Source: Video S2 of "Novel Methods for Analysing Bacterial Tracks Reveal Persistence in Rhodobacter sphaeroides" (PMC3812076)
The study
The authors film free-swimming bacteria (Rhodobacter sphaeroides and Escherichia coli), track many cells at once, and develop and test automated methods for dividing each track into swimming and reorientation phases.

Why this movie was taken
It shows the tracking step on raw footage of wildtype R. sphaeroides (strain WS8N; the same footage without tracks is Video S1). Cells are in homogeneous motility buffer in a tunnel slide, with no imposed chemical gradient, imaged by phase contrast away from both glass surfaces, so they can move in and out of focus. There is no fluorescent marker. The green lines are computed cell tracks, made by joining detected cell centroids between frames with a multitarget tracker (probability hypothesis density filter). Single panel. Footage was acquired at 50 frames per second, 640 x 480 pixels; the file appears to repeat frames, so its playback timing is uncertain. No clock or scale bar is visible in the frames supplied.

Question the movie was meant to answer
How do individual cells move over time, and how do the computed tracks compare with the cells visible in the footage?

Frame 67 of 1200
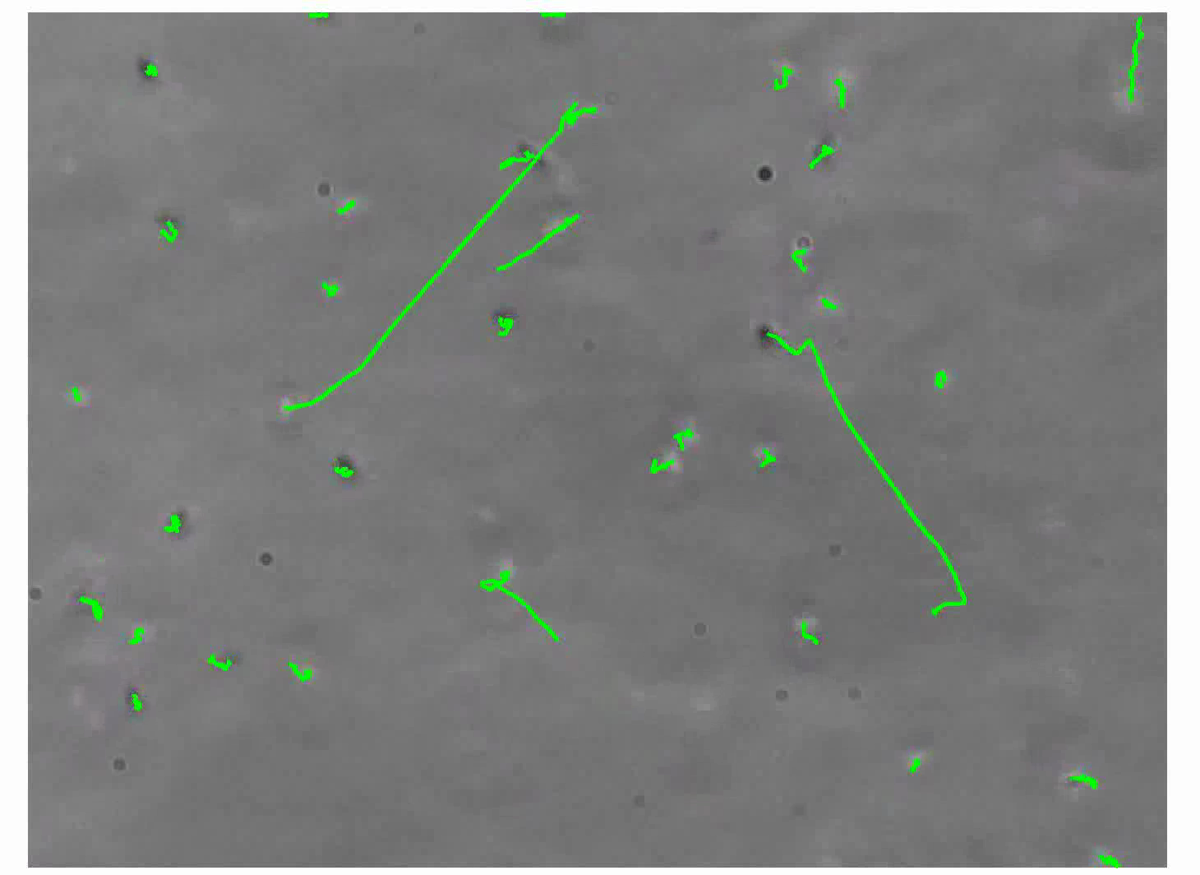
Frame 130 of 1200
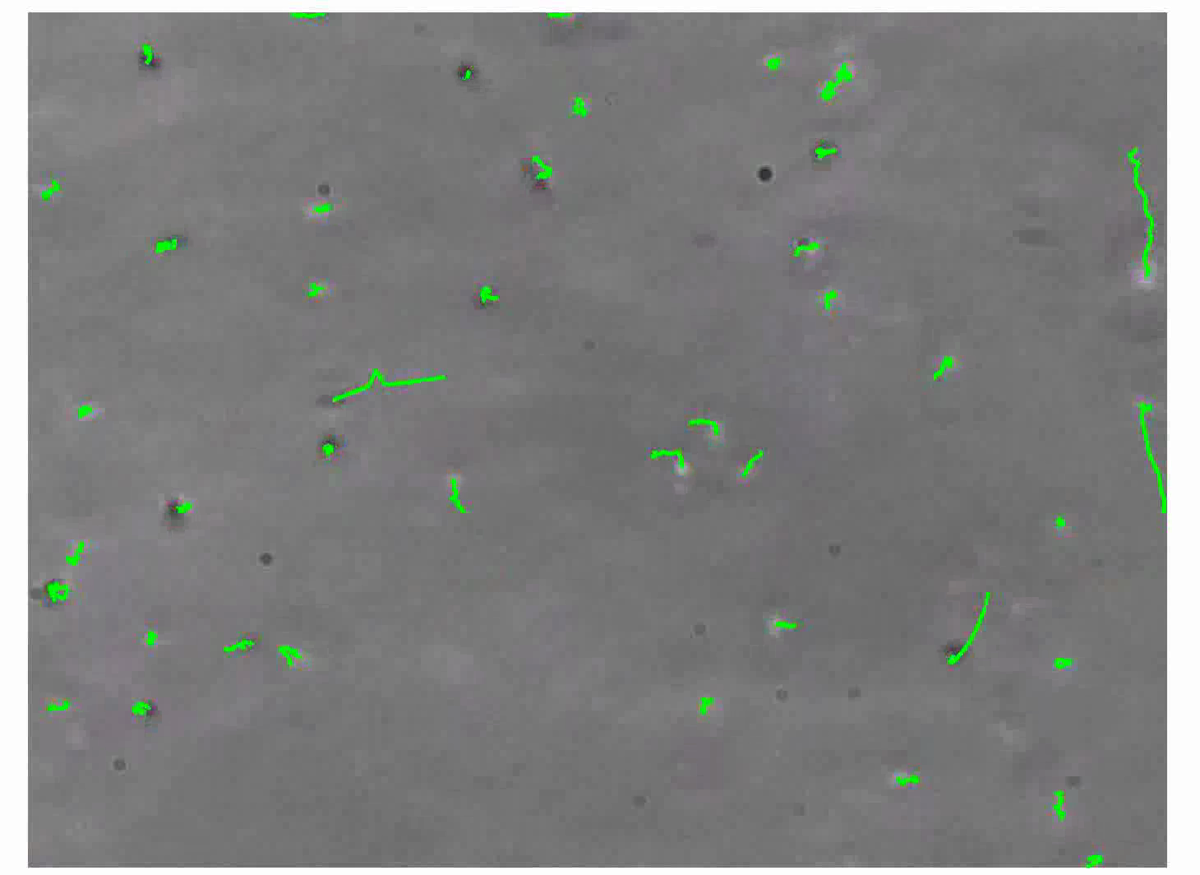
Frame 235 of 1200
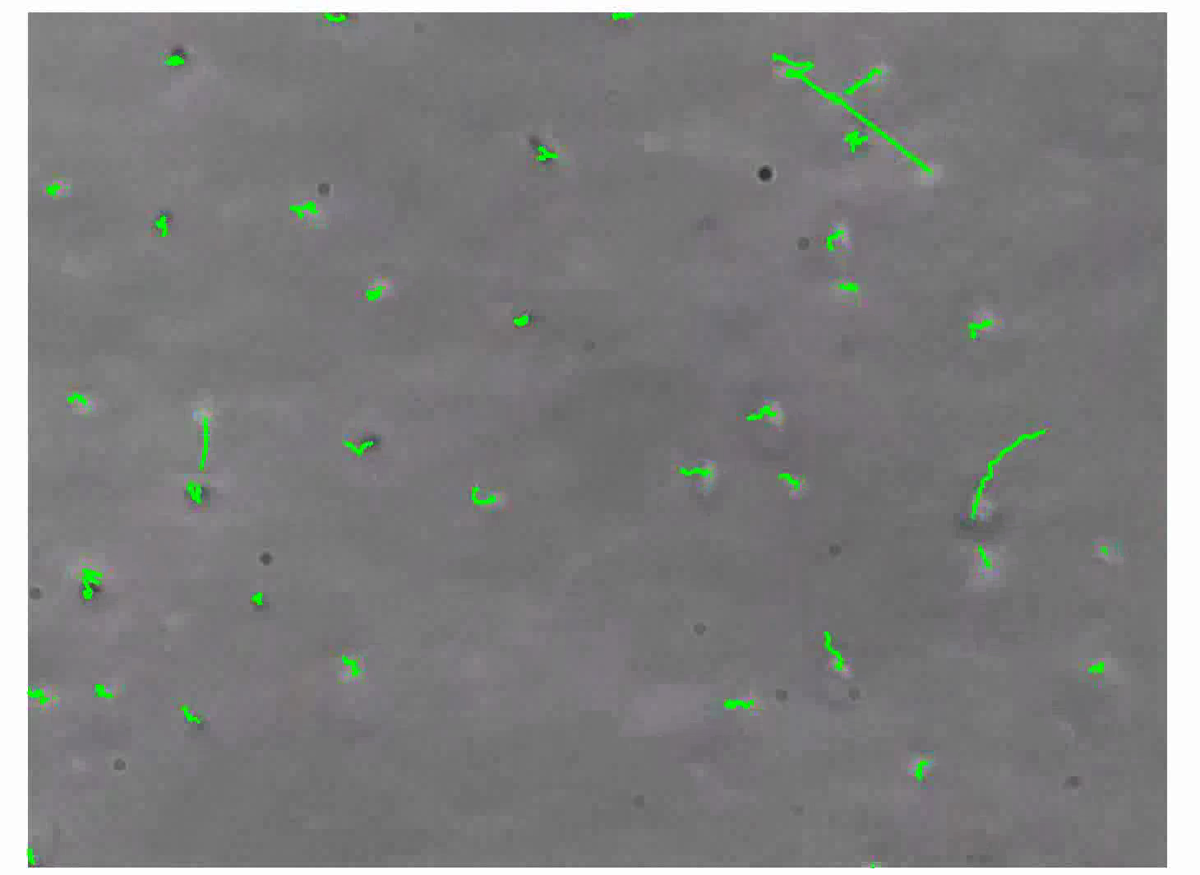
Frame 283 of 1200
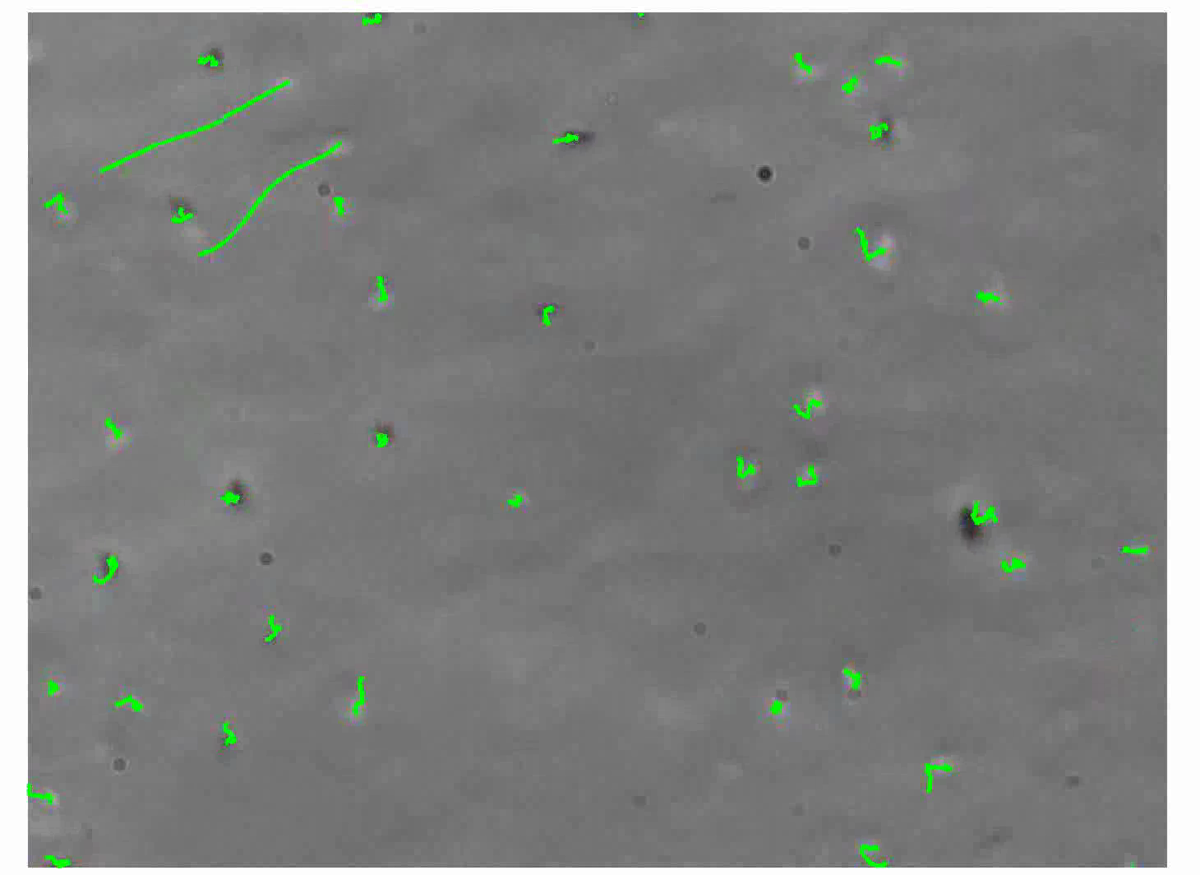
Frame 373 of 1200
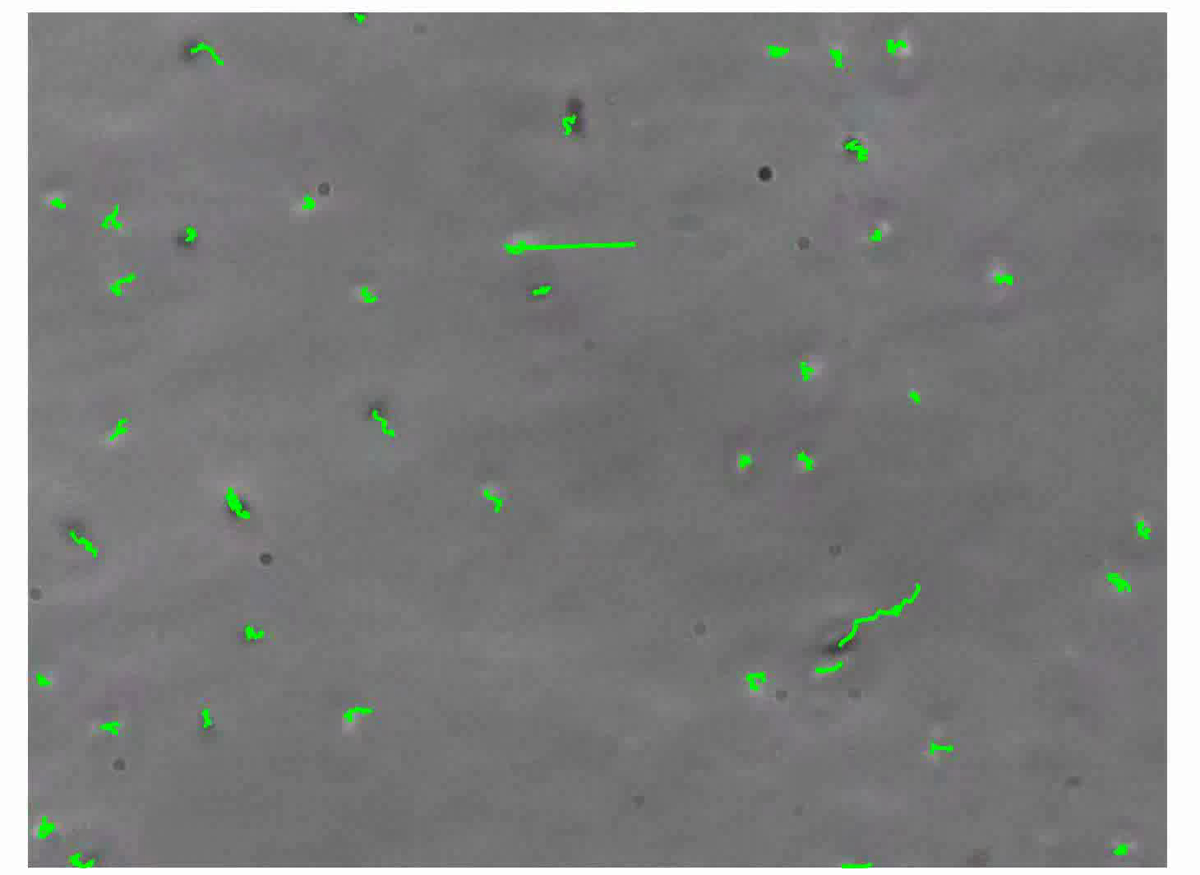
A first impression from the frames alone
Cells repeatedly slip backward just after a run ends. In the frames, several runs end with a short backward displacement rather than a plain halt. At 103 the line extends past the visible bright cell and doubles back to it, and the notes record slips at about 235, 373, 445 and 889. It is established that a swimmer this small has no inertia to coast or recoil, and that the stopped filament relaxes to a short, wide coil. Inference: a filament pushing from behind that shortens into a coil could draw the body backward, leaving a mechanical signature of the stop in body position alone. The runs had different headings, so a single drift direction should not explain every case, although drift was variable. The main rival is overshoot by a tracker that predicts motion, followed by a snap back.

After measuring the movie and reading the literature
Stopping bacteria may slip back slightly
In one movie of a single-flagellum bacterium, 29 of 64 measured stops (against 15 of 58 in the time-reversed control) showed the cell image sliding back along its path, beneath a larger overshoot drawn by the tracking software, but the untracked clip repeated this under only one of five analysis settings and the cause is untested.

R. sphaeroides swims with one flagellum and reorients by stopping its motor. The first reader saw tracks double back at run ends and asked whether the coiling filament draws the body back.

The weaknesses come first. A secure answer needs overlay-free, well-contrasted stops. In S2 the low-overlay stops show no effect (16 against 11 reversed, p=0.82), and 20 of 21 high-contrast stops have overlay nearby. Video S1 has no overlay and is a different clip; it shows the effect in one of five tested settings (p=0.0045; otherwise p=0.46, 0.92, 0.61 and 0.54), and one early pass pointed forward. Looser contrast in S2 gives p=0.20. About 5 of the 16 most negative S2 events are linking errors.

The drawn hooks are mostly the tracker. None of the reader's five cases is a clean body slip: at 233-239 the line coasts off the cell, before 445 labels hop within a defocused pair, and the cell before 889 had not been running. In 18 measurable stops the drawn tip lay a median 2.7 px past the cell's furthest position.

Yet something remains in S2. With the overlay removed, cells relocated and drift subtracted, 29 of 64 stops slipped back more than 4 px and 10 moved forward as much; reversed run starts gave 15 and 15 of 58 (medians -3.5 against 0.0, p=0.006). At high contrast, a subset, it was 14 and 1 of 21. The median was negative in all four headings, and simulated dead stops under painted overshoot gave under 1 px, though without compression. Five cells show it by eye, including an unlabelled one that retreats about 11 px in 0.16 s. A running cell covers about 9.5 px per frame.

So a backward image shift in a subset of stops is seen and somewhat more likely than not to be real. Its cause is untested. Armitage's review says the filament collapses from its far end against the body when the motor locks; a shortening filament could pull the body back, but no filament is visible. A change of pitch or focus could do the same, and in a check the bright band swaps sides. Brownian motion is of similar size (D about 0.3 square microns per second).

The text of the paper that I read reports no slip and warns that trajectories during stops are inaccurate; its main figures could not be opened, nor could Rosser 2014. What would be new beyond the review is the rearward body movement itself. Labelled filaments, or hand-centred wildtype tracks averaged along the prior heading, would decide it.

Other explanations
A. Tracker overshoot alone, together with residual overlay or compression effects on my centroids, about 0.25. For; 20 of 21 high-contrast events have overlay nearby and the low-overlay subset is null. Against: simulation (no compression), an unlabelled cell, individual S1 ridges.

B. Optical centroid shift from pitch or focus change at the stop, about 0.25. For: bright/dark defocused pairs; the bright band swaps sides; the authors allow errors up to half a cell diameter. Against: no known reason for a consistent rearward sign. Not tested.

C. Brownian motion, selection of maxima and linking errors, about 0.18. For: similar size; about 5 of the 16 most negative S2 events are linking errors; sideways control also negative; S1 not robust. Against: time-reversed control with a fixed-time measure.

D. Drift, about 0.02: subtracted; 4 of 4 headings agree.

E. Elastic unwinding or brief reverse rotation, about 0.05: the motor is unidirectional and locked in stops; not tested.

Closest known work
Nearest opened: PMC9198570 (passages read), a review of R. sphaeroides. Same: abrupt stops, motor locked, filament collapsing from its distal end and coiling against the body, reorientation beyond Brownian. Left as new: rearward translation of the body after the stop, which the passages read do not mention.
PMC3812076 (opened, read in part): same cells and footage, stops and angles; no displacement along the old heading in the text read.
PMC4208361 (Rosser 2014): tried, not in the open collection, so prior report there is not excluded.
PMC10866024 (not opened; search opening): says that when bacteria stop there is no drift.
PMC5711944 and PMC9021275 (not opened): push/pull/wrap modes of polar tufts, from search openings only.

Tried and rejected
S1 as the raw version of S2: wrong, different stretches. First 50 Hz event finder in S1: n=6, mean forward +3.2. 25 Hz subsamples of S1: two of four near zero. Low-contrast S2 events: mostly background, p=0.20; a low-overlay split of that set was -1.5 (n=123) vs +0.1 (n=102) but is dominated by background detections, so not used. Contrast-filtered low-overlay S2: null. Strict S1 ridge tracker: null; it scores the visible frame-244 recoil as positive because the cell resumes running in the window. S1 in a check: null at n=6 and n=3. Many cuts, no multiple-testing correction, and repeat events per cell not excluded, so p values are descriptive. Not run, call allowance exhausted: blinded hand centroids, the authors' tracker on dead stops, simulation with compression, main-figure viewing. Not possible here: labelled filaments, control strains. Pixel size is missing from the text read.

